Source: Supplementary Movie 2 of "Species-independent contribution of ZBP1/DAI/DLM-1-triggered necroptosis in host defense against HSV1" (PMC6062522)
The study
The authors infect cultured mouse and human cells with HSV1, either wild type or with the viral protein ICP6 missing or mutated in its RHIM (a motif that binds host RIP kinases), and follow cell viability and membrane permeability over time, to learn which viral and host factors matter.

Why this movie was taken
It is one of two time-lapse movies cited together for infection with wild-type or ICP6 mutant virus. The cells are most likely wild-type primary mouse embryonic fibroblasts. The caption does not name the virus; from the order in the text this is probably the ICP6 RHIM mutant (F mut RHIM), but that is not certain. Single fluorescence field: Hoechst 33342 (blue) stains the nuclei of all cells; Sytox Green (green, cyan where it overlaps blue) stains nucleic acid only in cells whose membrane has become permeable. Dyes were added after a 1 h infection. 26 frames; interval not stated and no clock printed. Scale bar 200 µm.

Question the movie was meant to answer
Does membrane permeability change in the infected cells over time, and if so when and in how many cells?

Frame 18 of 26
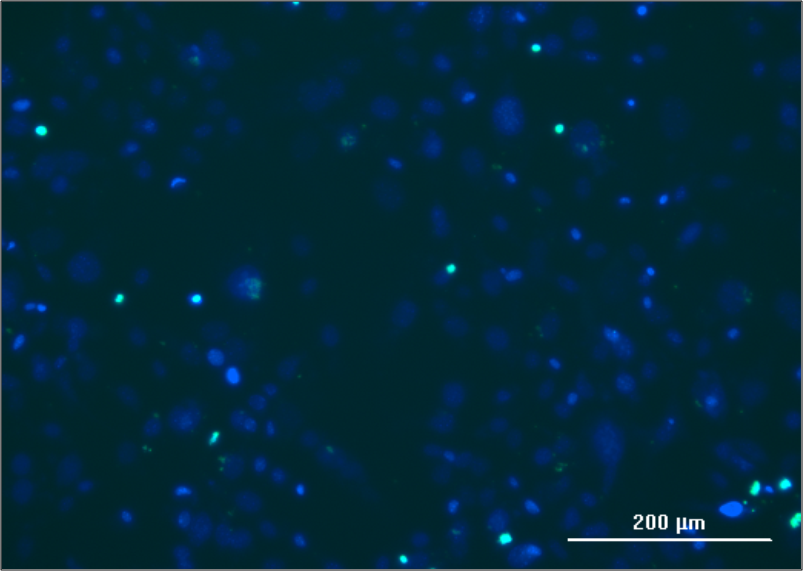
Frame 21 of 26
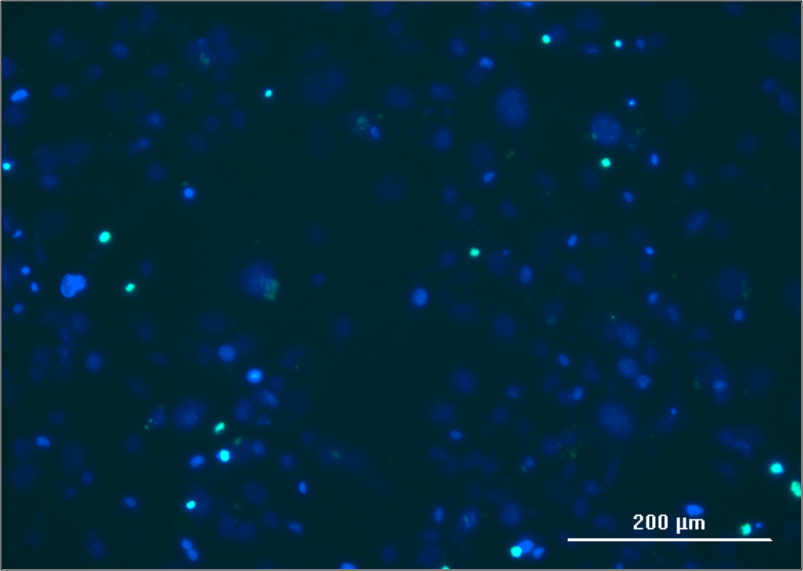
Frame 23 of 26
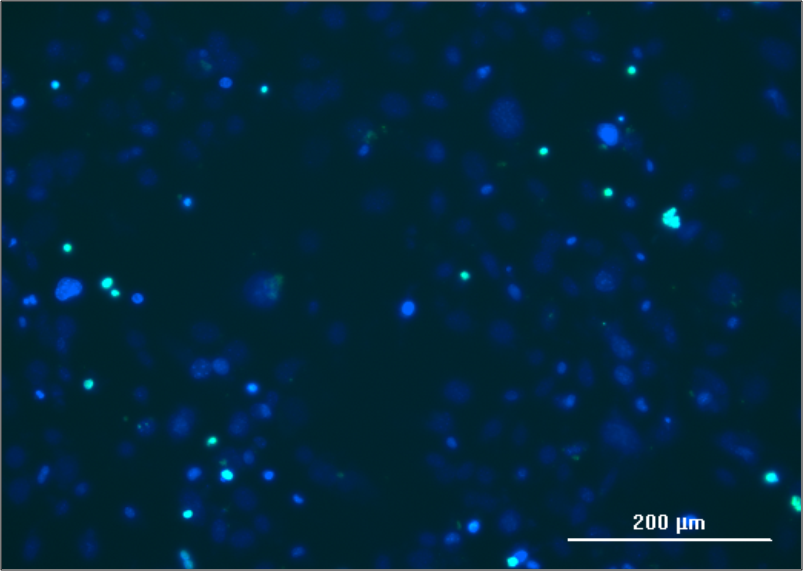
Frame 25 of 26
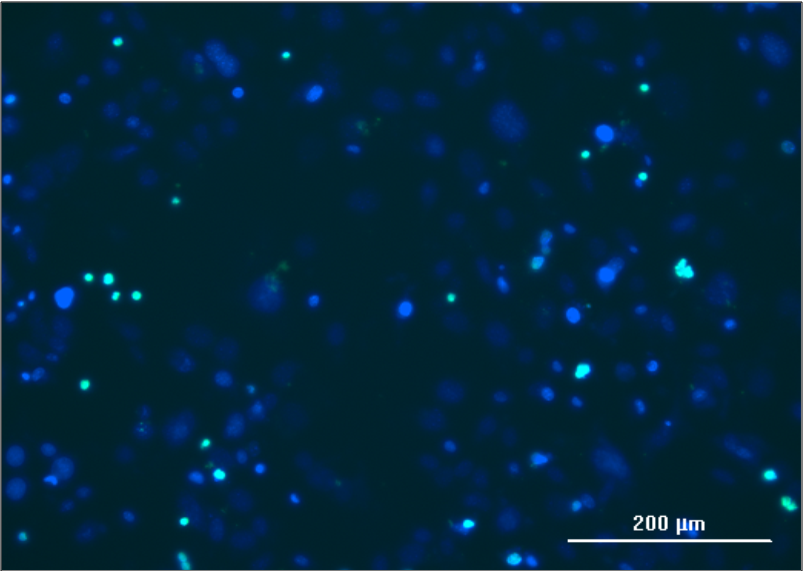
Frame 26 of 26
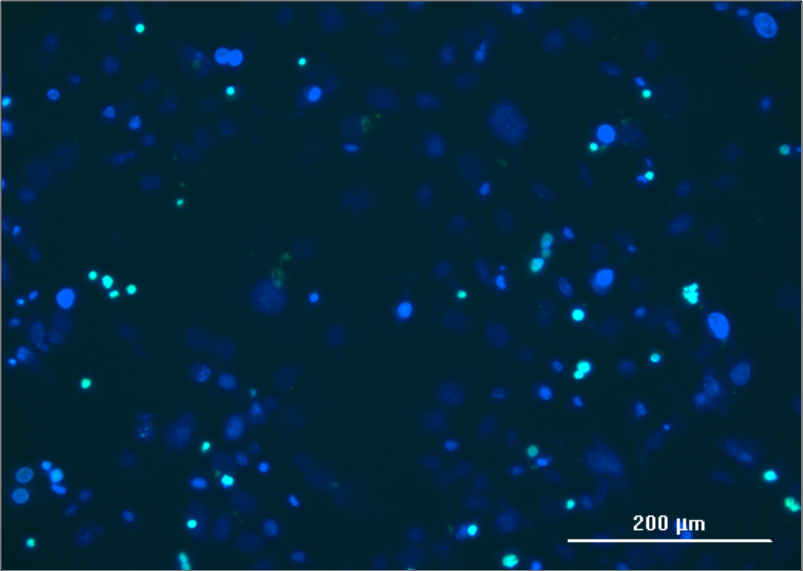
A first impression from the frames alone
Large nuclei jump in Hoechst signal while excluding Sytox and without shrinking much. Several pale nuclei become much brighter within one or two frames while still large. Compaction alone should raise brightness roughly as area falls, so the total Hoechst signal may rise. Hoechst is known to be pumped out by ABC transporters, so lost pumping through ATP depletion could let more dye in while Sytox remains excluded. A selective early rise in membrane permeability or changed DNA accessibility are alternatives. If so, brightening would be an early physiological failure in the cell rather than chromatin condensation. This is inference, because no integrated signal was measured.

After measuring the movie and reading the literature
Some nuclei gain Hoechst before cells leak
In two movies of cells infected with herpes simplex virus, 8 of 9 hand-measured brightening nuclei gained two to three times more total Hoechst signal within one or two frames while Sytox was still not visible, 3 of them without measurable shrinkage, and 4 of the 9 were then seen to take up Sytox.

The cause is untested: neither movie measures ATP, dye pumping, chromatin or focus depth, and no uninfected or death-resistant control movie exists. What follows is about a dye signal in selected nuclei.

During HSV1 infection some nuclei become strikingly bright with Hoechst, which enters living cells, while Sytox, which enters ruptured ones, is not visible. The first reader suspected that total signal rises, not only brightness. In a fixed circle it rose at least 2.1-fold in 8 of 9 usable nuclei, four in each movie. The nuclei were chosen for being bright, so this is no rate. Ordinary frame-to-frame variation is about 6% in the main movie and 14% in movie 1.

Three of the nine, all in movie 1, kept their area within about 5%. The clearest, a binucleate cell, went from 49.4k to 135.9k at 819-820 px without clipping. Compaction cannot explain those three. In the main movie all five shrank during the jump, by 12-65%, and the upper-right nucleus, which had carried 96-97k a few frames earlier, shows nothing beyond compaction at its named jump.

Does rupture follow? In the measured windows 4 of 9 nuclei took up Sytox after two or three frames, one by a weaker link; four main nuclei had not by the end. In movie 1 bright Sytox-negative nuclei rise, peak near frames 10-14 and fall as Sytox-positive ones accumulate. Of traceable Sytox onsets, 54 of 55 in movie 1 and 11 of 14 in the main movie were bright one frame earlier, against 67% and 21% of control nuclei, but more than half of onsets could not be traced and bright nuclei are common even early.

A true gain of dye is the best reading, a little over even odds. Dye is in the medium throughout, ATP loss abolishes Hoechst exclusion elsewhere, and a related Hoechst can enter cells that exclude propidium iodide. Three results speak against it: signal falls when Sytox enters, early compact nuclei also carry 1.4-2.1 times the pale-nucleus signal, and the whole-field rise in the main movie is small. More accessible DNA or brighter bound dye fits almost as well. Failed pumping is only one option.

The overlay also hides Sytox below about 37% of its range in saturated nuclei, so exclusion is secure only in unsaturated frames.

The opened parts of the paper, including Fig. 1 and Fig. S1, use Hoechst only for counting; Figs 2-6, S2 and S3 were not opened. Hoechst gain without large-dye entry is already known, so this is a new case of a known kind.

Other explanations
1) Chromatin-bound dye becomes more accessible or brighter, without extra uptake: about 27%. For: texture coarsens at the jump; fall of flux at Sytox entry is not against it. Against: nothing decisive; needs H2B and dye washout.
2) Rounding or refocusing inflating flux: about 10%. For: cells round up; early compact nuclei have 1.4x (main) and 2.1x (movie 1) pale flux, part of which may be mitotic DNA content. Against: fixed wide aperture, unchanged outline in 3 of 9, neighbours unchanged by eye. No z-stack, so not excluded.
3) Compaction alone: about 3% overall; excluded for the 3 constant-area nuclei, but sufficient for the upper-right f22-f23 jump.
4) Display scaling, clipping or another cell on top: about 3% for the measured nuclei; background is stable at 47-48. It explains many automatic detections.
5) Viral DNA synthesis: about 2%; expected to be gradual.
6) Sytox bleed into blue: not in unsaturated nuclei with background green, but it may affect late whole-field sums.

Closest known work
Nearest opened: PMC7948979 (passages). Same: nuclear Hoechst gain in cells excluding propidium iodide. Differs: Hoechst 33258, KCa3.1/Ca2+ driven, viable cervical cancer cells, no infection or later rupture. Next: PMC3206937 (passages): glycolysis block depletes ATP and abolishes Hoechst 33342 exclusion in side-population tumour cells; no imaging of spontaneous death. Left as new: only the timing in single HSV1-infected cells, a 1-2 frame Hoechst step before visible Sytox.
Also opened in passages: PMC3599614 (Hoechst plus PI time-lapse in neurons, nuclear size) and PMC11468280 (Hoechst plus PI counts); no such step in what I read. PMC7305196: MLKL/SYTOX chronology, Hoechst on fixed cells.
Abstract only: PMC4496231, PMC5381900. From memory, a lead only: Hoechst-high, PI-negative early apoptotic cells in flow cytometry.

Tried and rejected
First script failed and was rewritten. First tracker slipped to neighbours (left f21, lower right f19-20, M1 lower f8-9), and those values were dropped. Three of 12 fixed-aperture candidates are missing: lower right, right f26, and M1 (684,576), which drifted to a Sytox-positive cell. M1 upper and M1 lower were seen to brighten and then turn Sytox-positive after 2 and 1 frames but were not in the fixed-aperture set and are not counted. Onset test: 54 of 55 traceable movie-1 onsets and 11 of 14 main onsets were bright one frame before, against 67% and 21% of control Sytox-negative nuclei; 1 and 3 onsets came from pale nuclei; 58 of 113 and 23 of 37 onsets had no linkable precursor. Early frames already have 41% and 24% of nuclei over the same brightness cut, so brightness is not specific to dying cells.

